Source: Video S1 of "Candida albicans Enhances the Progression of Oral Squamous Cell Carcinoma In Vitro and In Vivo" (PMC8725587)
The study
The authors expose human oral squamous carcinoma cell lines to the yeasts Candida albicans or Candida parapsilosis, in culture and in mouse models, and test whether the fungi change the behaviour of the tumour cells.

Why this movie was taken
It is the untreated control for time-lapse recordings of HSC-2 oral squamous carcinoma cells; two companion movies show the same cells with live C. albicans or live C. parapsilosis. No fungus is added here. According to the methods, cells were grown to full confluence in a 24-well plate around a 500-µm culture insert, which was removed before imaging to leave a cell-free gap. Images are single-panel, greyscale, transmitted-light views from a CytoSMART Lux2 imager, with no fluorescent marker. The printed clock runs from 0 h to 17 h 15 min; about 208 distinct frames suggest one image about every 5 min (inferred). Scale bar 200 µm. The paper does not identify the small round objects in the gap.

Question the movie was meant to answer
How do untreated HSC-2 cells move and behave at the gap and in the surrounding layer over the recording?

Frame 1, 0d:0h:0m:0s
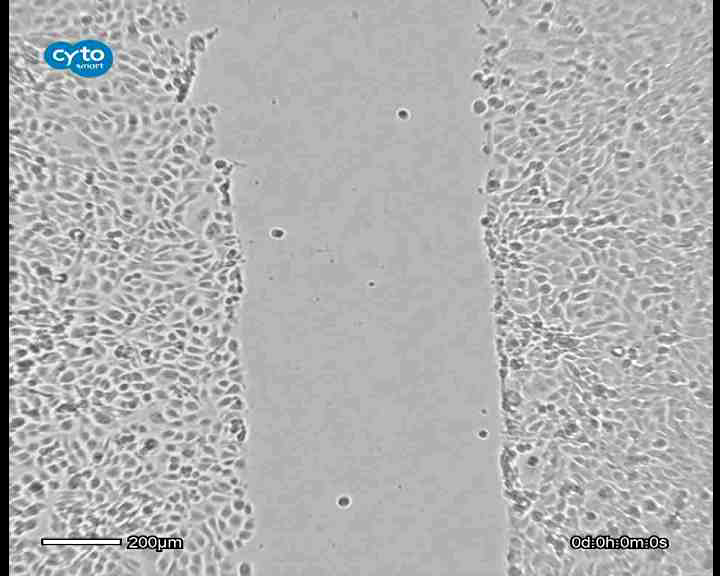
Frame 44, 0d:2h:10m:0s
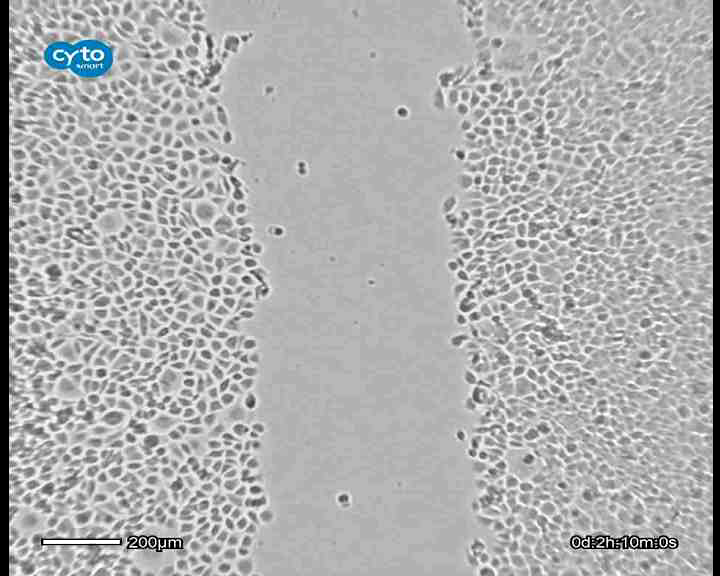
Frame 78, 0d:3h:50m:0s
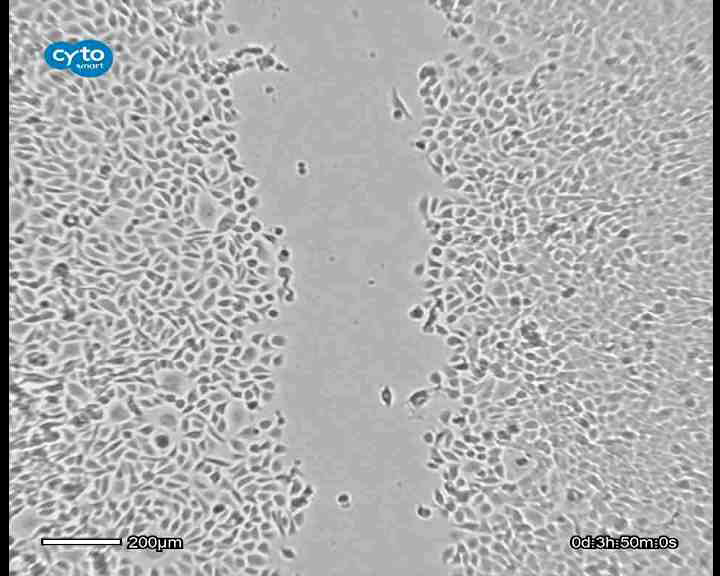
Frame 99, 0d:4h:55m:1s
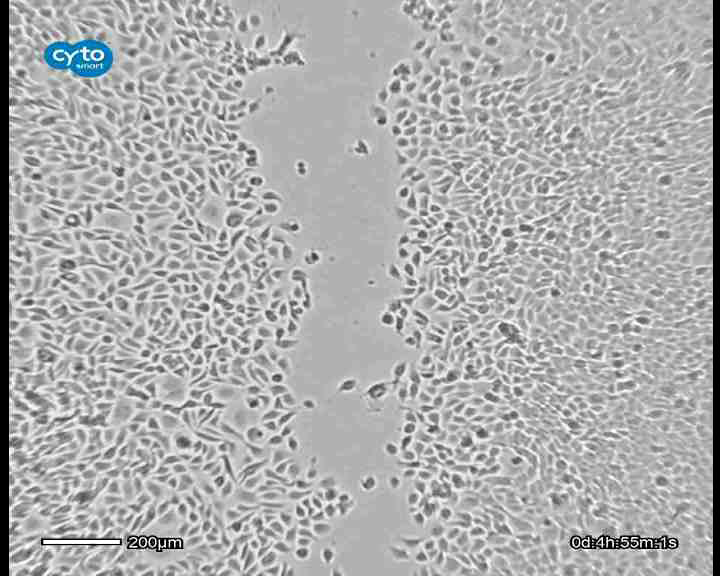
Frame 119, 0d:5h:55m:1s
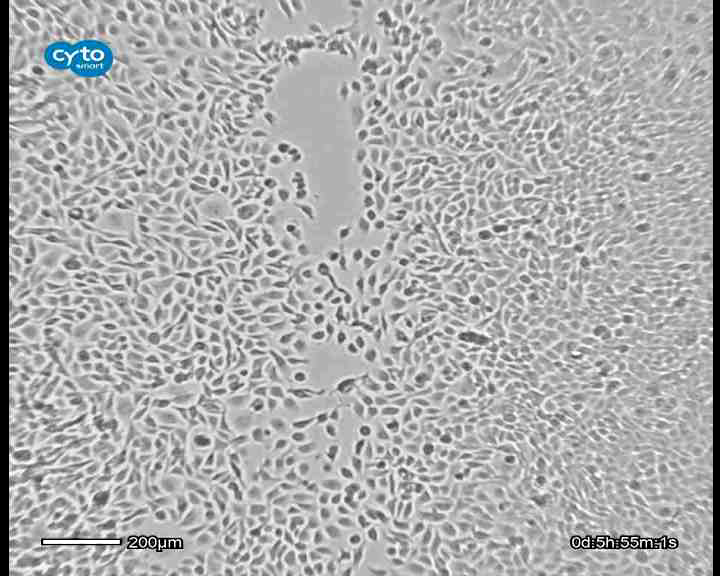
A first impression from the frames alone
Cells deep in the sheet stay still for about 3 h, then start moving as followers turn into spindles. Frames: the persistent dark round cell hardly shifts from 25 min to 2 h 55 min, although the margin ahead advances by very roughly 75 µm. It then speeds up to about 50 µm/h by 4.5-5 h. Cells in the same region change from cobblestone to spindle over the same window. Inference: the tissue between edge and tracer is stretched before deeper cells join, so a mobilisation and stretch front moves backward at very roughly 80 µm/h, and elongation may mark its arrival rather than a change of cell type. Established knowledge: backward-travelling mechanical and ERK activity waves are known in other epithelial sheets. The notes describe elongation and flow separately but do not link them to a travelling front.

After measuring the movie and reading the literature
One lagging cell mimicked a still sheet
A dark round cell inside a closing tumour-cell sheet hardly moved for about 2.5 hours, but the cells around it were already moving past it towards the gap, so it does not show that the tissue at its depth was waiting for a wave of movement.

First, what went against each side. The tests for a front came out against it in the right sheet and inconclusive in the left. Tests of cause (ERK, myosin, adhesion) cannot be run on transmitted light, and there is no second untreated movie.

The first reader followed one dark round cell in the slower left sheet and inferred that tissue at its depth waited about three hours for a backward-moving stretch front. The cell's path is real: 5 µm by 150 min, 10 µm by about 175 min, 89 µm by 300 min, with no horizontal drift in gap debris.

It does not represent its surroundings. All 43 of 43 tracked points 33-97 µm away had moved further than it by 150 min, 37 of them more than 20 µm; thinned to about one per cell, 10 of 14 exceed 20 µm. An overlay shows neighbours passing it. At 225-300 µm depth in the lower left sheet only 11 of 65 points had moved 10 µm or less by then. This meets the reader's own refutation. A nearly still zone exists deeper and only in the lower left: 50 of 87 points at 350-450 µm had moved 10 µm or less by 175 min.

I then tested for a front without that cell. In the right sheet mid-acceleration runs slightly earlier with depth (-8 min per 100 µm, 90% CI -11 to -2). In the left it shows no clear slope over all bands (4, CI -7 to 24). Limiting it to 75-400 µm gives 37 min per 100 µm (CI 1 to 50), a range I chose after seeing the data; the upper left is unordered and the lower left shows a step beyond 300 µm. Left-sheet elongation is real and its half-rise is ordered over the first three bands (135, 190, 215 min), which favours a front, but comes at 150 min at 300-400 µm, which does not. On the right elongation is weak. A fixed speed threshold gives a tidy edge-to-deep order even on the right, so it cannot show a front.

Neither companion movie shows a consistent order. All three show elongated-to-cobblestone change in the first frames, which might be recovery after handling.

Best reading: graded sheets accelerate broadly at about 2-4 h, with late local patches, and one cell lagged inside moving tissue for reasons unknown. A weak left-sheet delay stays possible. The passages and figures read in the source paper do not report it. Backward waves of acceleration, stretching and elongation are already published, and delayed deep onset after barrier removal is known, so little would be new.

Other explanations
1. Backward mobilisation and stretch front marked by elongation. For: left-sheet delay at 75-400 µm, ordered elongation in the first three left bands, still patch at 350-450 µm lower left. Against: opposite slope on the right, no slope over all left bands, elongation early at 300-400 µm, the 80 µm/h estimate rests on the tracer. About 0.2 for some left-sheet front; under 0.05 for the one described.

2. Fixed-threshold illusion: a graded sheet that accelerates everywhere crosses any fixed speed first at the edge. On the right the 20 µm/h crossing is 40, 75, 135, 140, 155, 155 min although mid-acceleration is not delayed with depth. Likely (0.6) explains part of an apparent delay.

3. Recovery after insert removal or warming. Cells look elongated at frame 1 and cobblestone by frame 10 in all three movies, then re-elongate. No temperature or medium record: untested, about 0.4 as a contributor.

4. Dark round cells lag as a class. Not shown: of the 15 darkest tracked objects, 6 trail their neighbours by more than 10 µm at 150 min, 3 lead by more than 10 µm and 6 are within 10 µm. Some may be debris.

5. Drift or tracking artefact. X-drift zero; 1961 of 2084 points pass forward-backward tracking. Under 0.03.

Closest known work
Nearest: PMC4109844 (opened), DA3 tumour and MDCK sheets: backward wave of coordination in both, and with HGF/SF coinciding backward waves of acceleration and stretching with cells larger and more elongated. Same as the claim; differs in cell line and HGF/SF.
PMC7591531 (opened): MDCK after barrier lift; at 4 h edge cells are fast and elongated while deep cells change little, changes spread backward by 24 h, and it cites retrograde unjamming, deformation and ERK waves. Same kind; much larger sheet, nuclear tracking.
PMC7235313 (opened): model; states deep cells start later and polarity spreads backward after barrier removal.
PMC5990758 (opened): backward velocity waves, about 10 µm/min, far faster.
PMC7892579 (opened): ERK waves running opposite to migration in MDCK wounds; no ERK reporter here.
Left as new: nothing beyond the cell line.

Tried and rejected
First margin detection failed on empty frames, replaced by a row-wise one; it is unreliable late in closure and jumps in the C. parapsilosis movie, so depths there are approximate. A first aspect-ratio run returned no output and the next was noisy, so bands were pooled. My earlier statement that left elongation is no later at depth was too strong: three of four bands are ordered. Fixed speed thresholds rejected as a front test. 'Dark round cells lag in general' rejected as not shown. A check's output was cut before its shape test, rerun as a check. Search for lagging giant or engulfed cells gave no useful match.

